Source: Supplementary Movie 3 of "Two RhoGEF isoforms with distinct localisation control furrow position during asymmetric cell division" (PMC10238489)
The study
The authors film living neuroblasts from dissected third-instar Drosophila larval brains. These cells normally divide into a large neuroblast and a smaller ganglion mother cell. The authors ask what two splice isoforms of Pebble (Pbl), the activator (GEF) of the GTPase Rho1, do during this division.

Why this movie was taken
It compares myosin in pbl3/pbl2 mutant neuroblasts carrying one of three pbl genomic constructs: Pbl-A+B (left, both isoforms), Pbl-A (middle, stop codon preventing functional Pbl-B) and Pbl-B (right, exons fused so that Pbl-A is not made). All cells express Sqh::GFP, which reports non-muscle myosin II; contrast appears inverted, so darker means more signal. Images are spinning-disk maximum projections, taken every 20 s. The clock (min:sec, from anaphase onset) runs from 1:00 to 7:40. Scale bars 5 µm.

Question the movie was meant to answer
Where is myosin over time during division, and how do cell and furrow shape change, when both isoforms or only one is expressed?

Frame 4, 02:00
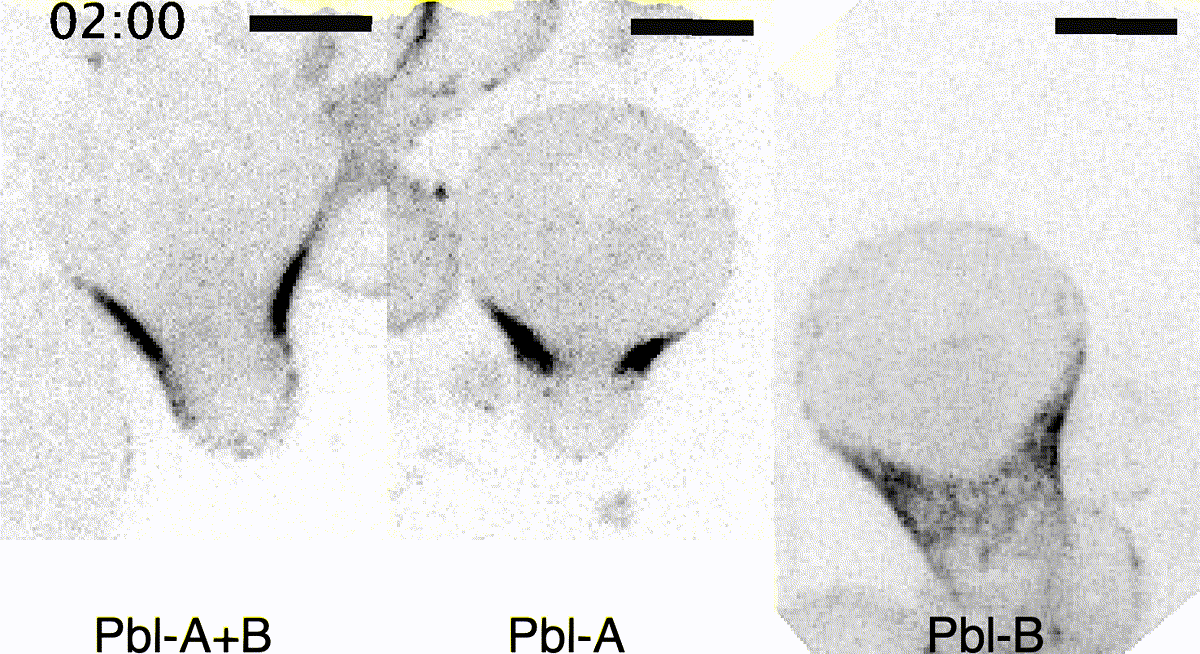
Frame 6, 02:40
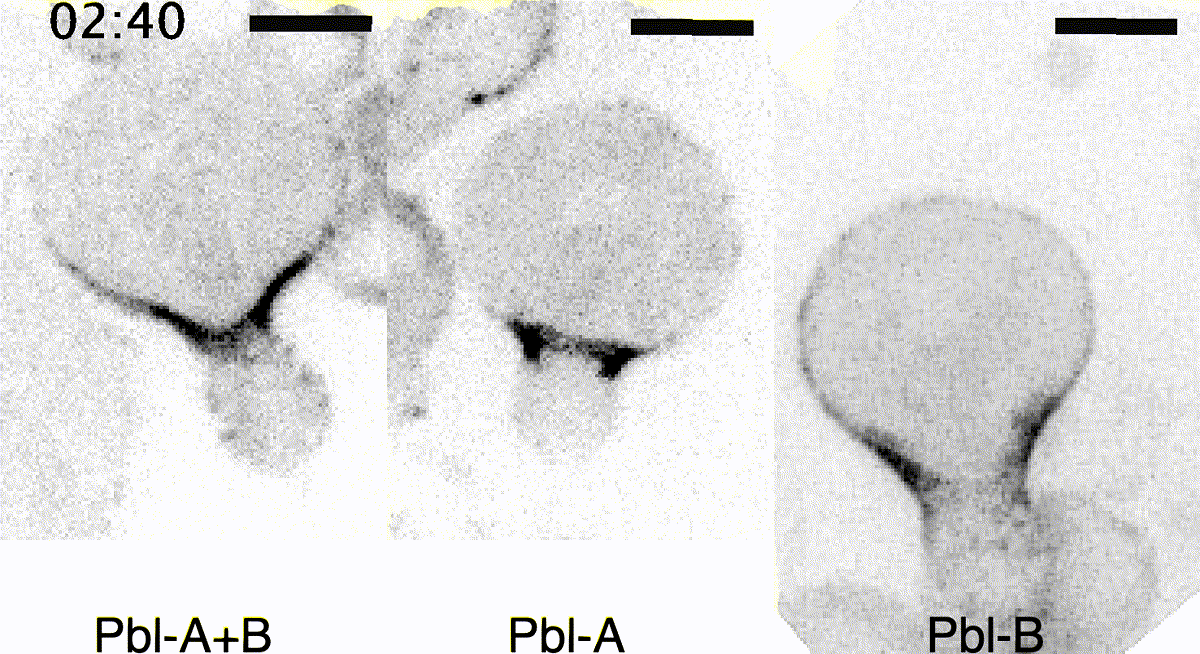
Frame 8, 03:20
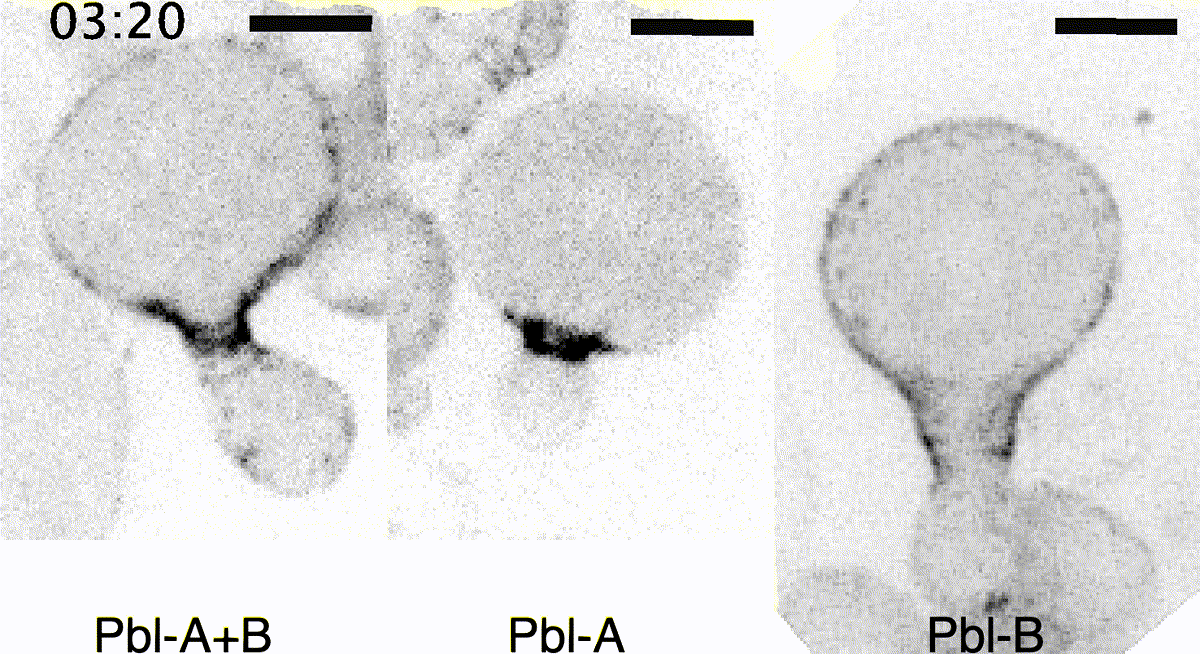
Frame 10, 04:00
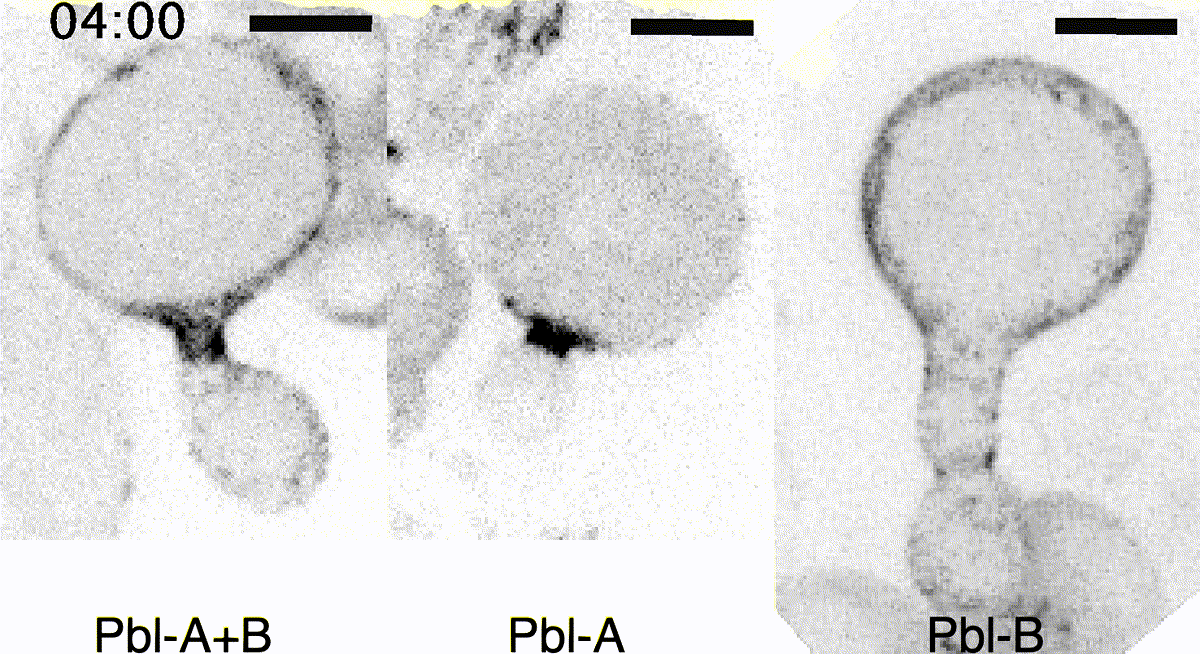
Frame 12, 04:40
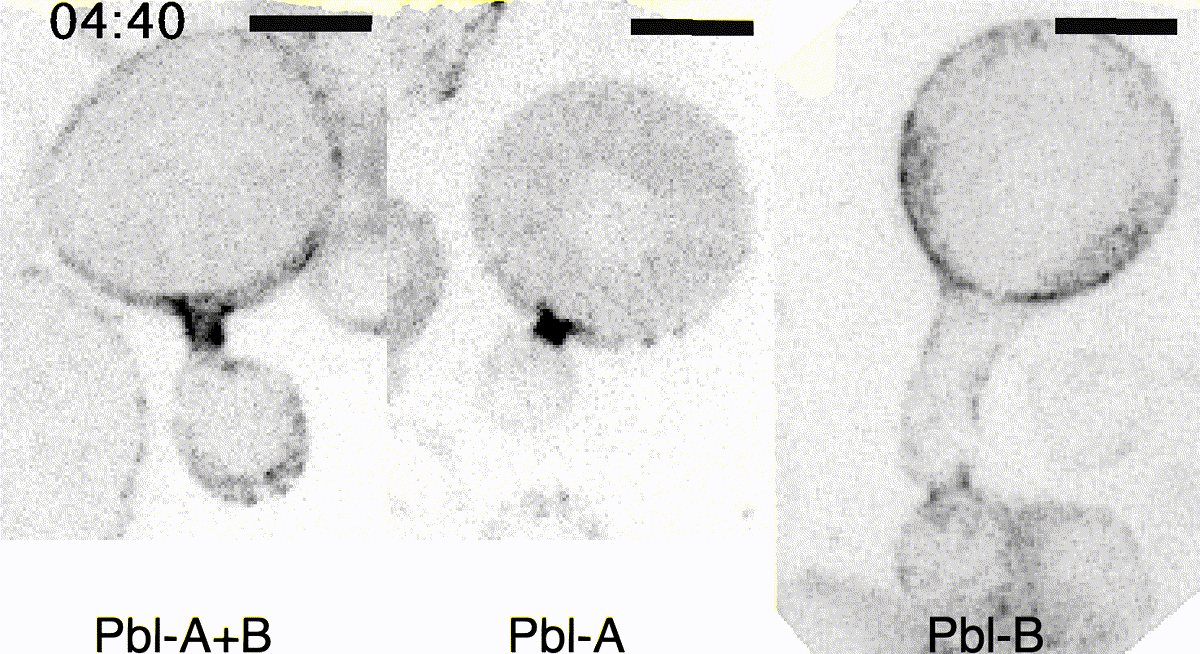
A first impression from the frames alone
The bud enlarges during constriction with both isoforms but not with Pbl-A alone. Seen: the Pbl-A+B bud grows from about 5 to 6 µm across around 2:40-3:20, while its collar is still open and myosin begins spreading over the neuroblast. The Pbl-A bud stays small, and that neuroblast's cortex stays nearly bare. Inference: Pbl-B-dependent broad cortical tension may push cytoplasm basally or let the furrow shift apically, adjusting final daughter size after the furrow is set. Much of the growth comes before the cortical peak, so contraction near the furrow is the better driver.

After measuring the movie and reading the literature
A small bud grows in one two-isoform cell
In the one fly neural stem cell shown with both Pebble isoforms, the bud of the small daughter nearly doubles in volume in about a minute while its neck is open; buds of two cells lacking isoform B did not grow, but neither did buds of two other cells that have it.

When a fly neural stem cell divides, its furrow cuts off a small basal bud, the future ganglion mother cell. The first reader saw this bud grow during constriction with both Pebble isoforms but not with Pbl-A alone. In the two cells shown, one per genotype, that is right. The A+B bud goes from 59 µm³ at 2:20 to 110 µm³ at 3:20, with width rising from 4.9 to 5.6 µm, then stays near 100-112. The Pbl-A bud goes from 51 to 40 µm³. Moving the hand-placed cut line does not remove the contrast over that minute. Two limits apply: counted from 2:00 the A+B gain is only 83 to 110, and nothing more is gained between 3:20 and 4:00.

Growth is not a general property of cells with Pbl-B. It occurs in 1 of 3 measurable ones. The Movie 4 control stays at 118 to 117 µm³ and the Movie 2 GFP::Pbl-A cell, which keeps its normal pbl gene, falls from 146 to 104-117. Both start large. Without Pbl-B, 0 of 2 grow; pblMS goes from 58 to 52-59. At similar neck widths the A+B bud is as small as the two buds lacking Pbl-B, yet it ends at control size. The needed test, further undersized buds with Pbl-B, cannot be run here.

This one cell illustrates the source paper's own model. Fig 1j-l shows GMC size tracking initial furrow position in pblMS much more than in wild type and proposes that too-basal furrows are corrected; Fig 4m shows smaller final GMCs in Pbl-A than in A+B, n=27 and 33. The Discussion points to cortical mechanics. I found no plot of bud size over time.

The suggested driver is untested. In this A+B cell neuroblast cortical myosin was 0.43 at 3:20, when growth had ended, and 1.21 at 4:00, which suits contraction near the furrow better than contraction of the whole cortex. No flow, tension or pressure was measured, and no volume loss from the roughly 900 µm³ neuroblast was resolved.

Related papers describe unequal cortical expansion in fly neuroblasts, Pebble-dependent myosin efflux and daughter size difference growing during cytokinesis in worms. What remains new is a timing detail from one cell. It deserves a count: bud volume and polar myosin followed together in many cells sorted by initial furrow position.

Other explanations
1. Cell-to-cell difference in shape and furrow position, unrelated to genotype. For: one cell each; 2 of 3 cells with Pbl-B show no growth. Against: buds alike at 2:20 end 2.7-fold apart, in the direction of the paper's population data. About 25%.

2. Measurement effect of the cut line or of the bud swinging in or out of plane. For: the bud tilts during growth; 83 to 59 to 110 is non-monotonic. Against: width rises 4.9 to 5.6 µm and the rise survives every cut shift. About 12% as the main cause.

3. Contraction of the whole neuroblast cortex squeezes cytoplasm basally (a mechanism within the best reading, not exclusive). For: Pbl-A has less enrichment; 50 µm³ is only 5-6% of a roughly 900 µm³ neuroblast. Against: growth precedes the polar peak; no neuroblast loss resolved. About 20%.

4. Relaxation or expansion of the bud cortex, as in anaphase cortical expansion (PMC5680339). For: the growing bud has little cortical myosin. Against: the Pbl-A bud is also bare and does not grow. About 15% as a contributor.

5. Rounding of a tapered bud with fixed surface. Against: from 2:20 or 2:00 the measured surface could enclose at most about 60-80 µm³ (arithmetic on), below 110. About 5%.

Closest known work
Nearest: PMC10238489 (source, opened). Same: smaller final GMC without Pbl-B and furrow correction with it. Left as new: only the time course in one cell (growth over 2:20-3:20, ending before the polar myosin peak).

PMC5569077 (opened at passages): Pebble-dependent myosin efflux and daughter elongation. Differs: no bud volume growth in the passages read.

PMC5680339 (opened at passages): unequal cortical expansion and furrow placement in fly neuroblasts. Differs: anaphase, no Pbl isoforms in the passages read.

PMC8885824 (opened at passages): daughter size difference grows during cytokinesis in C. elegans Q.p, with cytoplasm proposed to move through the furrow. Differs: the large daughter grows, driven by Arp2/3.

Mammalian work on polar contractility displacing furrows is cited by the source (refs 60, 61); not opened.

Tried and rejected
Global threshold with minimal-chord neck: leaked into neighbours and haze. First edge tracing with a fixed seed: locked inside the tilted A+B bud; it had suggested no lasting A+B growth, and its drawn contours visibly miss half of the bud, so it was redone with bud-centred seeds. A+B at 6:20 and 7:40 cut along the tilted midbody read 76 and 55 µm³; the line crossed the bud and was replaced by a higher, flatter one (104 and 104). Pbl-A at 5:40 (30 µm³) is an under-trace. Polar enrichment from 5:00 on rejected because it rises in Pbl-A too. Early pblMS frames (2:20-3:00) are poorly traced (42-65, wide spread). Not measured: Movie 1 WT, Pbl-B, RacGAP50C RNAi and the Movie 2 RacGAP50C and GFP::Pbl-B cells (crowded, tubular or dim).

